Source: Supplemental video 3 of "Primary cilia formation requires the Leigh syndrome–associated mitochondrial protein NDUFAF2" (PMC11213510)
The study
The authors examine what NDUFAF2, an assembly factor of mitochondrial complex I, does in cells and in zebrafish. In zebrafish they inject morpholinos (antisense oligonucleotides that lower expression of a chosen gene) into one-cell embryos, with or without NDUFAF2 mRNA, and look at the larvae.

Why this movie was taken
It is one of four videos cited with the body-shape and heart images of the larvae. The groups in that figure are control morpholino, ndufaf2 morpholino, p53 morpholino, and ndufaf2 morpholino plus wild-type NDUFAF2 mRNA. The caption does not say which group this video shows, so the treatment is unsure. It is a single-panel transmitted-light view with no fluorescent marker; dark and yellow tones are not reporters. The matching still images are at 5 days post-fertilization; the age in the video is not stated. No clock, frame interval or scale is given.

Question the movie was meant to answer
What do the heart region and body of this larva look like, and how does the heart move over time?

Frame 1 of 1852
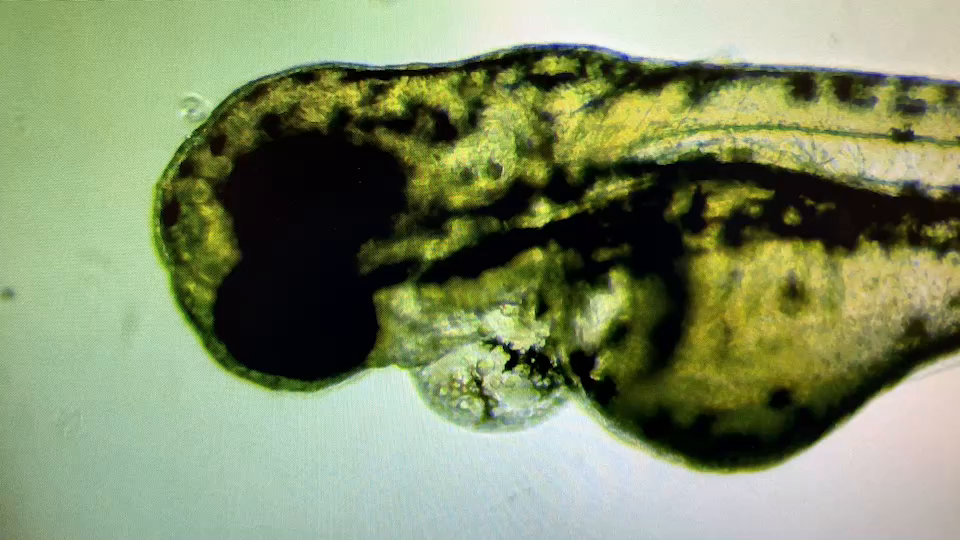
This zebrafish larva runs its circulation on a two-chambered heart lying beneath the head, just in front of the yolk. Normally the atrium receives venous blood and contracts first; the ventricle then drives it toward the gill arches and aorta, with valves limiting backflow. Cardiomyocytes need continuous ATP for contraction and calcium handling. NDUFAF2 helps assemble complex I, which feeds electrons from NADH into the respiratory chain, so its loss could weaken the heartbeat or disturb development. The movie can test how the heart moves, but not complex I itself, and this larva's treatment is unknown.

The body plan is established: both eyes are densely pigmented, the notochord runs straight through the visible trunk, and melanophores line the back and upper yolk. The yolk remains bulky, and I can see neither a protruding lower jaw nor a clear inflated swim bladder. If this is a 5-day larva like those in the stills, that suggests delayed development; a younger fish would also fit. The thin-walled pericardial region bulges below the head, consistent with mild fluid accumulation, although the heart chambers and dark pigment-like patches are hard to separate there. One frame cannot show whether the heart is beating, or how well.

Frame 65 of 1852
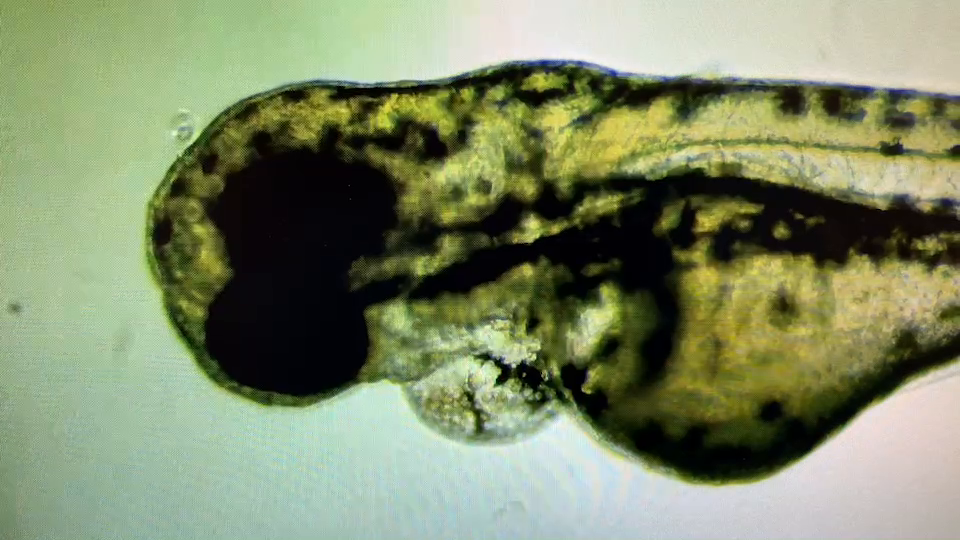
The heart is beating, about four times in this interval, and the beat shows as blood changing place inside the bulge. A brownish tint, probably blood seen through the chamber wall, comes and goes in the front part of the bulge beneath the beaded covering. Whenever it clears there, a similar smooth tan patch appears in the flecked tissue just above the melanophore cluster, where the upper sac meets the throat. Two chambers that fill in turn would do exactly this, so complete arrest can be ruled out. One beat takes roughly 14 to 15 frames.

The dark branched patches on the bulge keep their shape and position through each beat, which fits melanophores in the covering rather than blood in a chamber. The bulge itself hardly changes outline, because blood is being exchanged between the two chambers inside it.

The larva makes no visible swimming movement: eyes, notochord and yolk shift together without the trunk bending, so that displacement is camera movement or drift. This stillness may reflect anaesthesia or mounting and says nothing about the treatment.

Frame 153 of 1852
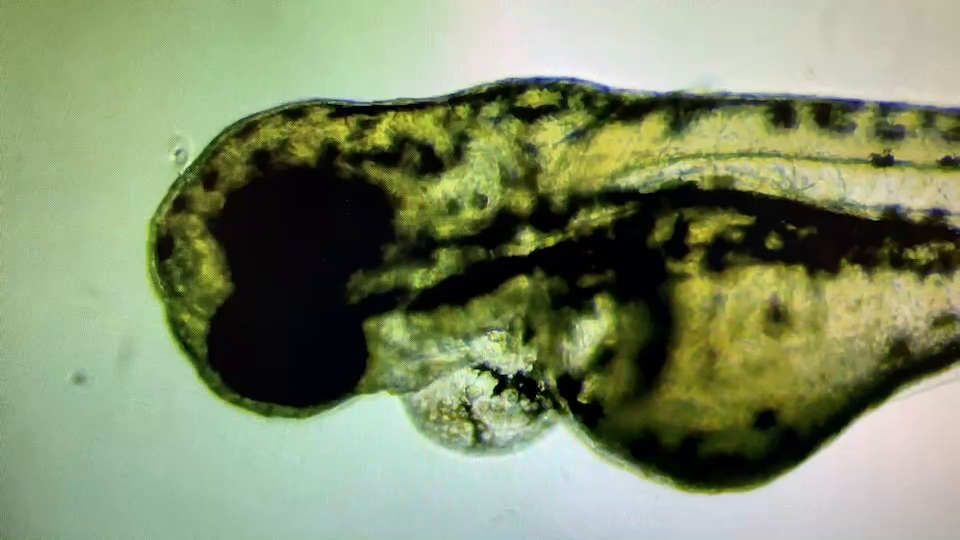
The heart keeps a steady rhythm, about six beats in this interval at just under 15 frames each. The tint in the front, lower chamber and the tint in the upper, rear chamber stay half a cycle apart, so each fills as the other empties. The upper, rear chamber lies closer to the yolk, where venous blood normally arrives, so it is probably the atrium and the front, lower one the ventricle. I hold those names loosely, because the two chambers commonly overlap when a young zebrafish lies on its side (PMC3819623). A strict half-cycle alternation also cannot say which chamber leads.

The change is confined to the heart. Head, trunk and yolk keep their form, and the otic vesicle behind the eye, with dark spots that are probably otoliths, moves only with its neighbours. That local restriction is what separates the beat from camera movement or a change in brightness, which would affect the whole animal.

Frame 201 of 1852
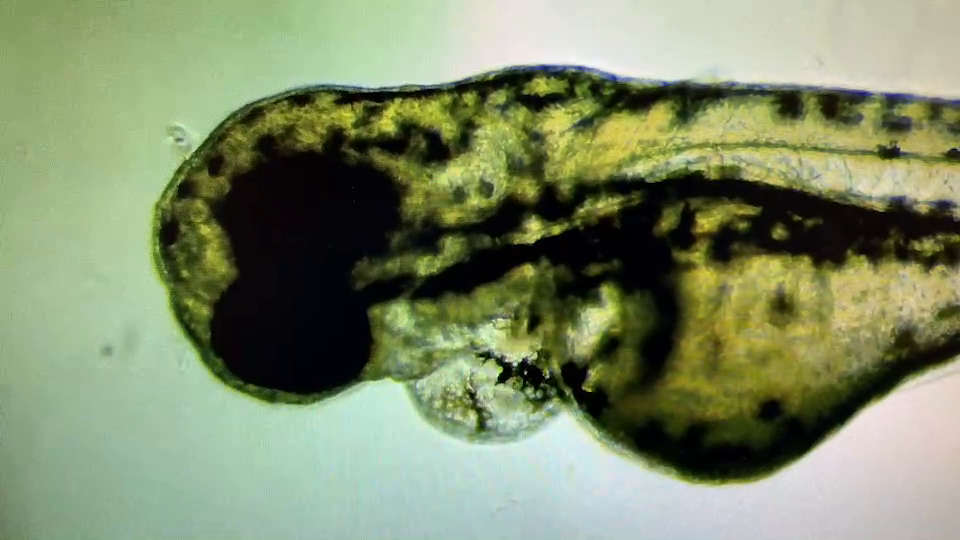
The heart goes on beating, a little over three times here, and the upper chamber is where the beat is easiest to see. Just above the melanophore cluster, flecked bright tissue gives way to a smooth tan patch, clears, and tans again, finishing tanned at the end. Blood filling and leaving the probable atrium beneath that tissue explains both the colour and the smoothing, since the flecks lose contrast when blood lies behind them. The front, lower chamber does the opposite each time. The otic vesicle and jaw tissue show no such cycle, so focus or flicker cannot account for it.

Blood is therefore exchanged between two chambers on every beat. That shows working muscle in the heart, but it does not measure how much blood is ejected or whether some slips back through the valve. The bulge keeps its size, and the trunk shows no swimming bend.

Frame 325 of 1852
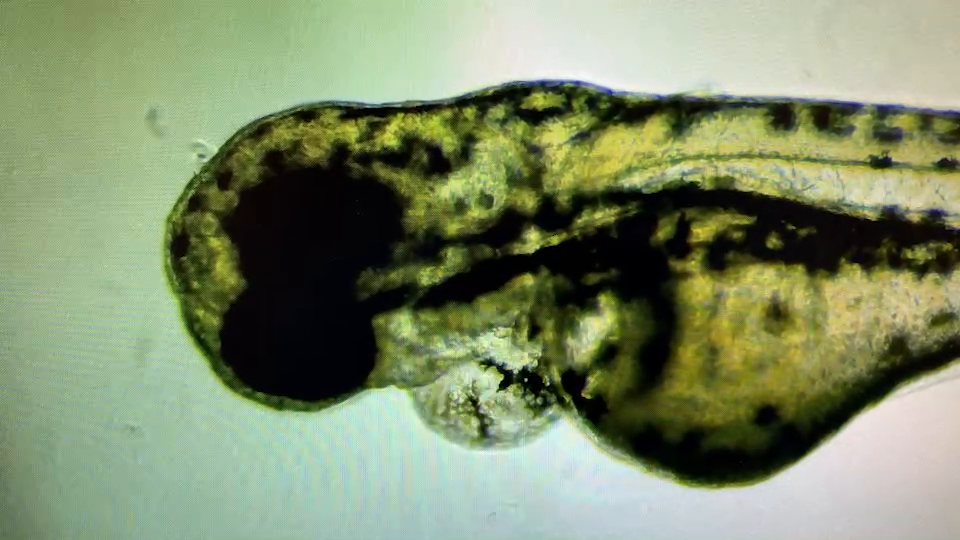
The heart beats about eight times in this interval, without a pause. The smooth tan patch where the upper sac meets the throat fills and clears each time, and the front, lower chamber tints in between. By the end the upper tissue is bright and flecked, meaning that chamber is empty at that moment, not that the heart has stopped.

The movement spreads over more of the bulge than the two tinted pools. It reaches from beneath the throat to close behind the bulge's outer wall, while the jaw, ear and yolk stay quiet. The heart itself therefore fills much of the bulge. Some excess fluid may still surround it, but any clear fluid space on the belly side must be thin, so the bulge alone is weak evidence for marked pericardial oedema. It neither grows nor shrinks here, so fluid is not visibly gathering or draining.

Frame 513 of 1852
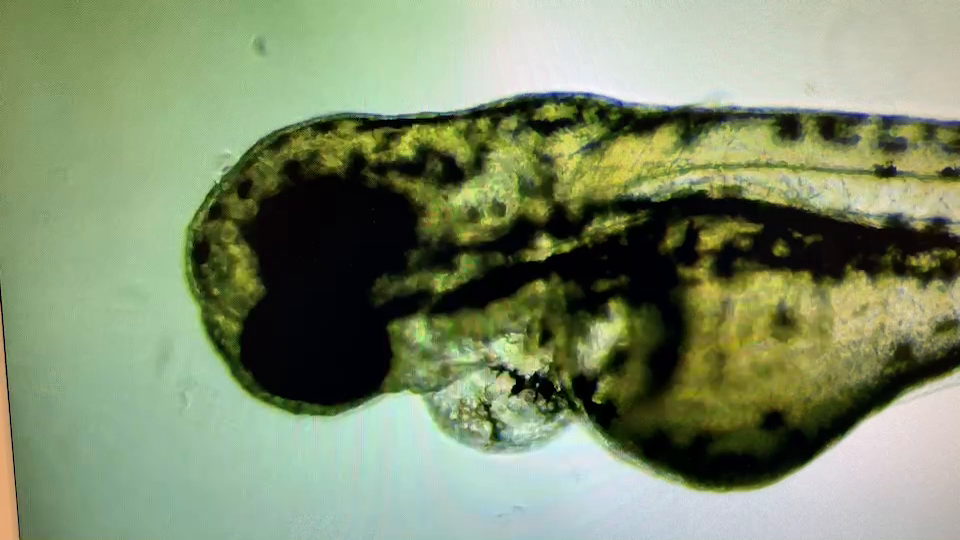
The heart maintains its rhythm through this long interval, with about twelve to thirteen beats and no missed one. The upper, rear chamber and the front, lower chamber keep exchanging tint in strict alternation. At the last moment the upper chamber holds blood and the lower one has cleared. A rhythm this even suggests that the pacemaker is working and that contraction follows it each time, although electrical activity itself is not visible.

The bulge keeps its form, and its melanophores keep their branched shape. Head, otoliths, trunk and yolk shift together without bending, and a display edge enters the view, so the camera is filming a monitor and moving; this is not muscle action. Both eyes are visible one above the other, so the larva lies partly rolled. Atrium and ventricle may overlap in this view, which limits any reading of their separate sizes.

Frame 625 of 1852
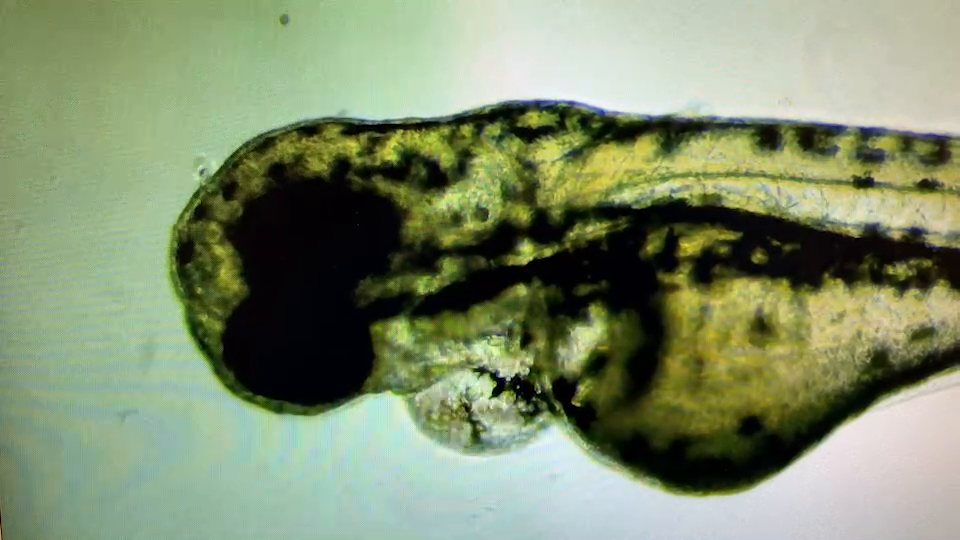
The heart beats about seven and a half times, passing blood back and forth between its upper, rear and front, lower chambers. It ends with the front, lower chamber tinted and the upper one clear, half a cycle away from where the interval began. The beaded spots over the front chamber stay in place while the tint behind them comes and goes. They therefore belong to the covering, probably skin or pericardial cells, and are not blood cells travelling with the flow.

The pale pocket between the bulge and the front of the yolk does not pulse with the heart, although venous blood normally enters the atrium near here. It is probably tissue or fluid outside the chambers rather than the inflow itself. The trunk neither shortens nor bends, and head, trunk and yolk keep their clarity, with no spreading opacity that would suggest dying tissue.

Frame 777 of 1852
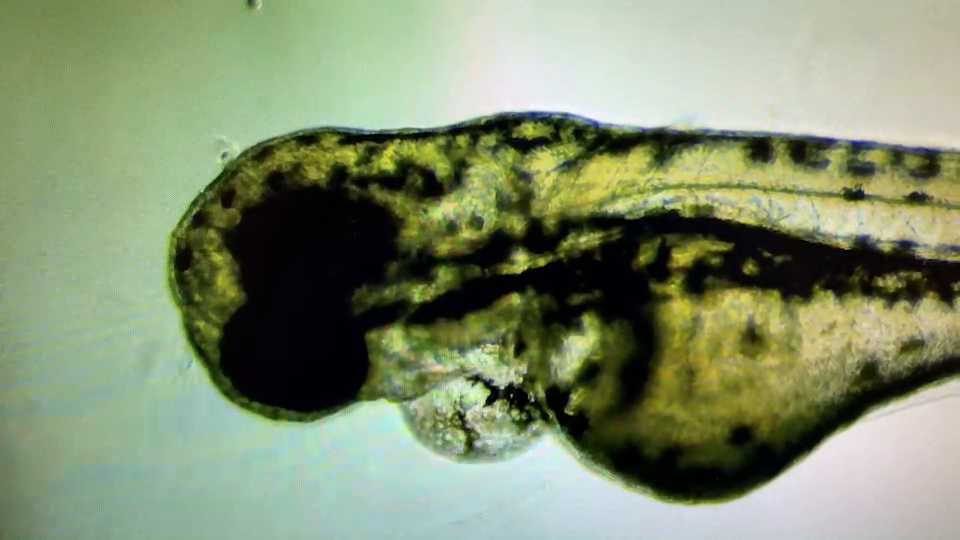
The heart completes about ten beats, with a stable spacing of roughly 15 frames and unchanged alternation of its two chambers. The flecked tissue between throat and bulge changes because the upper chamber beneath it fills and empties.

Blood flow in the trunk would show whether this pumping drives blood forward, because the dorsal aorta and main vein normally run just beneath the notochord. Here a dense melanophore stripe covers much of that region, and I can follow no stream of blood cells along it. That absence does not establish poor circulation, since pigment hides the vessels and fast cells would not be tracked at this resolution. So chamber filling is visible, and output to the body is not.

The notochord, trunk muscle and yolk shift together without bending or shortening. The melanophores keep their spread, with no sign of pigment gathering or dispersing, and the yolk does not visibly shrink, as expected if this recording is short compared with yolk use over days.

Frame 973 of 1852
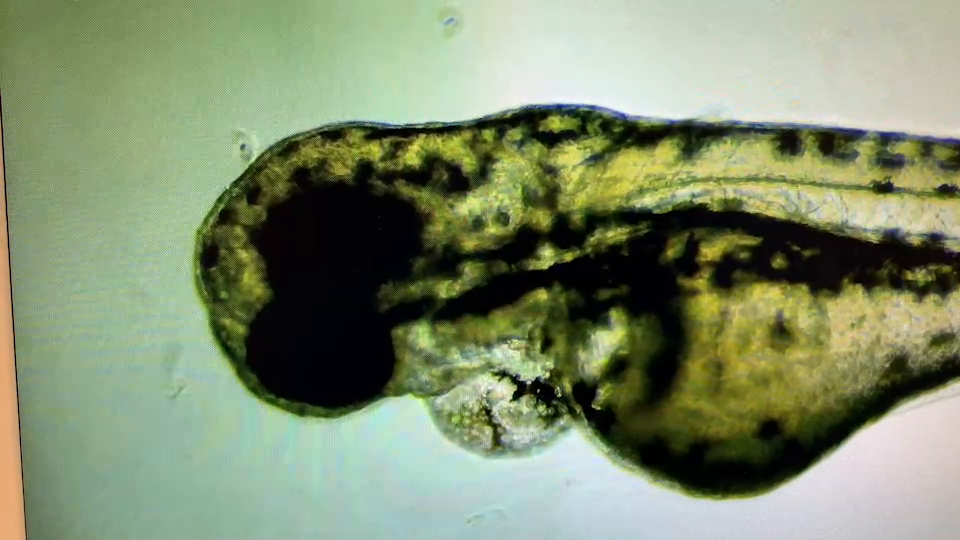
The heart beats about thirteen times here, still without a pause, and ends with blood in the front, lower chamber while the upper, rear one is clear. Each chamber must refill from somewhere, so venous return to the probable atrium is likely, though I cannot see it directly.

The front of the yolk is where to look for it, because in young zebrafish the common cardinal veins carry blood over that surface to the heart. I can follow no stream of blood cells there, though dense pigment could hide one. The scattered dark spots, probably melanophores on the yolk surface, keep their spacing, so the beating heart does not visibly squeeze or roll the yolk.

The larva lies still: a display edge enters again as the whole body shifts, so the camera filming the monitor is moving. The heartbeat is separate from this shift, since it changes the heart and nothing around it.

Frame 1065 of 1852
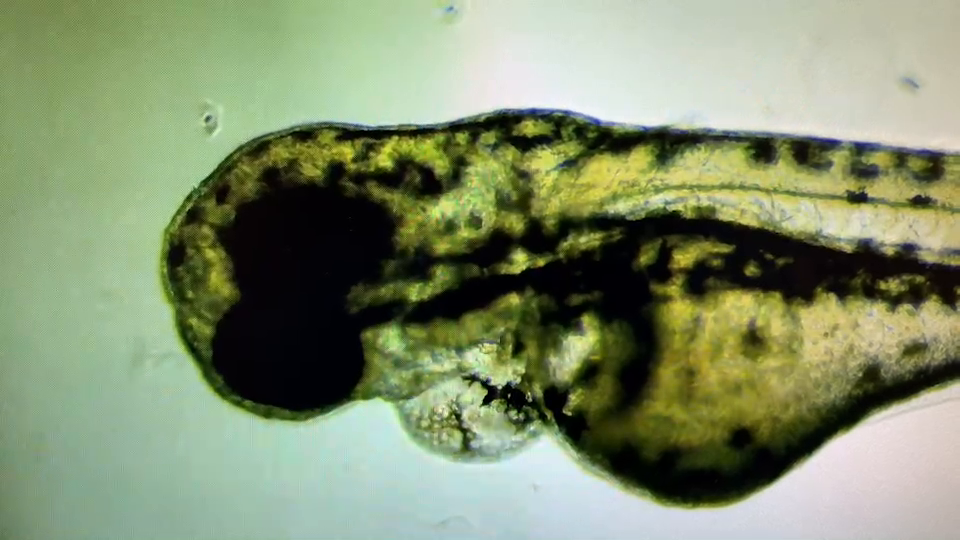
The heart beats about six times, and its two chambers keep exchanging blood while the pale pocket between bulge and yolk stays unchanged. The bulge's outer wall bows outward very slightly as the front, lower chamber fills and settles as it empties, by well under a hundredth of the bulge's width. Such a small excursion fits two chambers that fill in turn: the total volume inside the bulge changes little, even though each chamber's contents change clearly.

Particles in the water move past the back of the head, so there is liquid around the larva, not firm gel, at least near the head. The trunk nevertheless makes no swimming bend, so anaesthesia or reduced motor activity is a better guess than embedding alone. A beating heart in a motionless trunk fits anaesthesia, which can quiet swimming while cardiac rhythm continues.

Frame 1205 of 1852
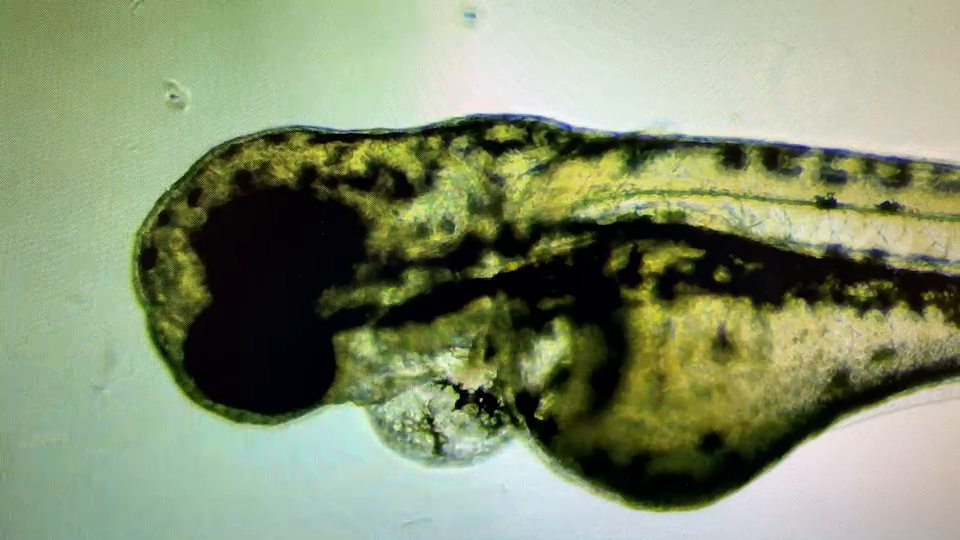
The heart beats about nine times in this interval. The smooth tan patch just above the melanophore cluster appears on every one of them as the upper, rear chamber fills, and the final moment happens to catch it full, with the front, lower chamber cleared. The flecked look at other moments is the same chamber emptied, so it marks a phase of the beat rather than a resting heart.

The otoliths, nearby melanophores and pale pocket in front of the yolk keep their form through these cycles. The alternation of two neighbouring pools argues for real transfer between chambers: a wobble of the whole heart would shift both together, not trade colour between them. Whether all the blood then moves forward into the vessels cannot be judged here. The bulge stays the same size, and the trunk makes no swimming bend.

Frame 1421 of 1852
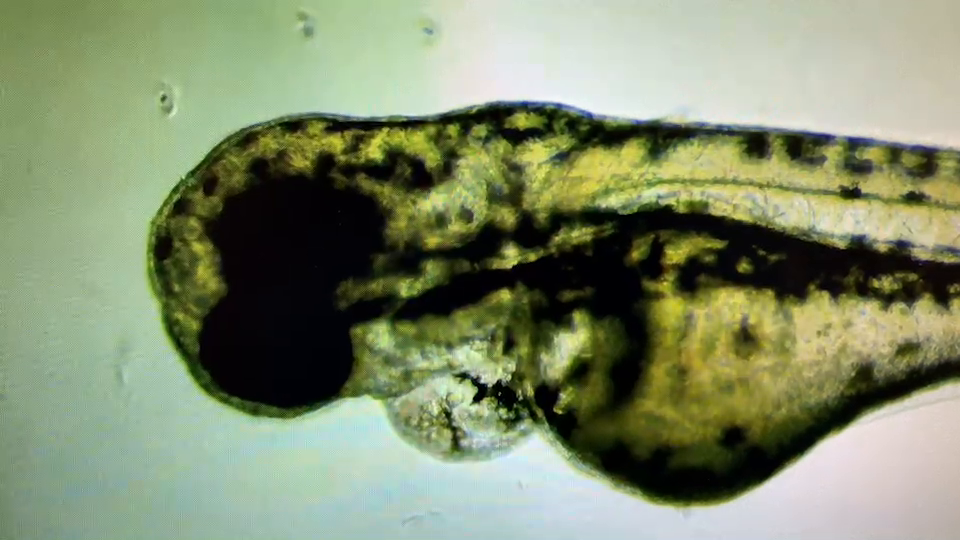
The heart beats about fourteen times, each beat now taking about 15.2 frames. That is a few per cent slower than in the opening part of the recording, when a beat took 14.4 to 14.8 frames. Mild cooling, anaesthesia or fatigue could slow a pacemaker this much, but so could a small change in recording speed. The rhythm stays even, and the upper, rear chamber ends cleared while the front, lower one holds blood.

The pale pocket between bulge and yolk, near the expected venous inflow, keeps its shape and brightness while the chambers fill and empty beside it. The bulge neither grows nor shrinks, so any fluid around the heart is neither visibly gathering nor clearing. Particles in the water slip forward relative to the head while the notochord and trunk muscle stay unbent. Local currents, microbes or passive drift could do this; swimming effort is not needed.

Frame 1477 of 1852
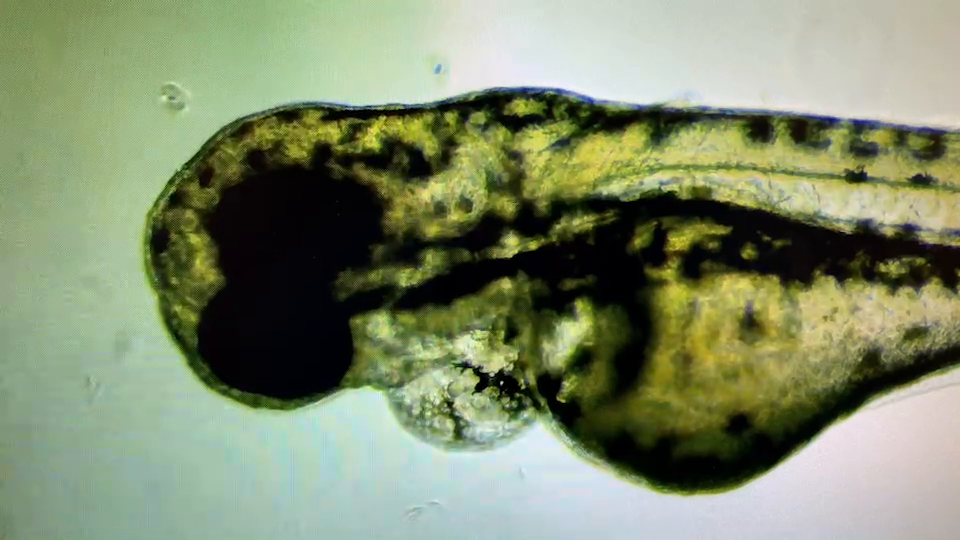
The heart beats between three and four times. The flecked tissue between throat and bulge turns smooth and tan with each filling of the upper, rear chamber, and the interval ends with that chamber holding blood and the front, lower one cleared. The flecks beside the melanophore cluster remain visible because they lie in the covering, while the colour change happens behind them.

The bulge keeps its size, and the pale pocket near the expected venous inflow does not pulse. The trunk muscle makes no swimming bend, and the scalloped upper yolk margin keeps its pattern, so neither muscle action nor yolk change explains the larva's slight shift. Particles above the head now part, one moving toward it and another away, so they do not reliably report the larva's drift; local currents or swimming microbes could move them.

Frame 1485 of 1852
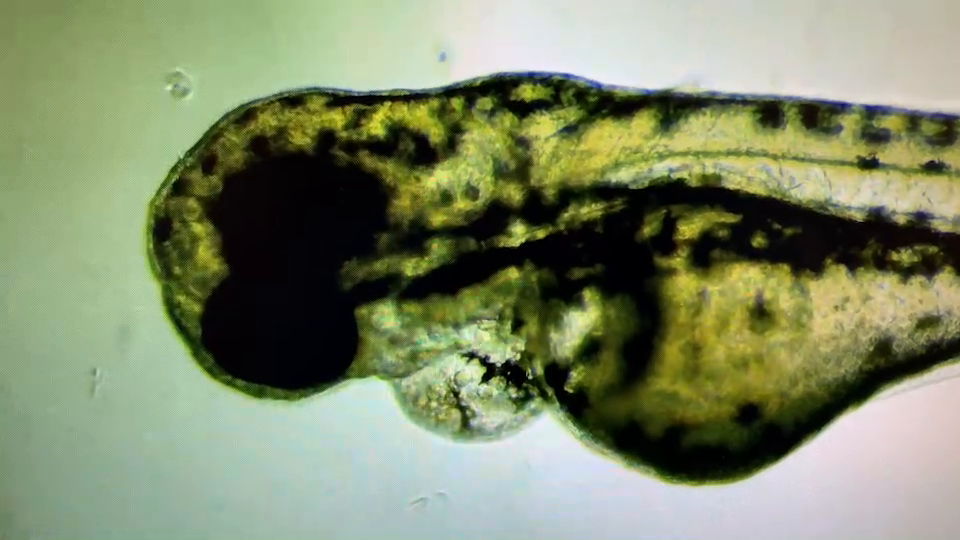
The heart passes through half a beat: the upper, rear chamber empties and the front, lower chamber fills. The tan patch above the melanophore cluster is present at the start, then fades to bright, flecked tissue by the end, while the area beneath the beads takes up the brownish tint. The two changes run together within these few frames, as expected when the probable atrium passes its blood into the probable ventricle. This is one stroke of the steady rhythm, at the same pace as the rest.

The stroke disturbs its surroundings little. The bulge keeps its outline to within a very small excursion, and the pale pocket near the expected venous inflow does not change with it. The notochord and trunk muscle stay unbent. The particles around the head shift together with the larva, so camera or stage movement explains the displacement better than swimming.

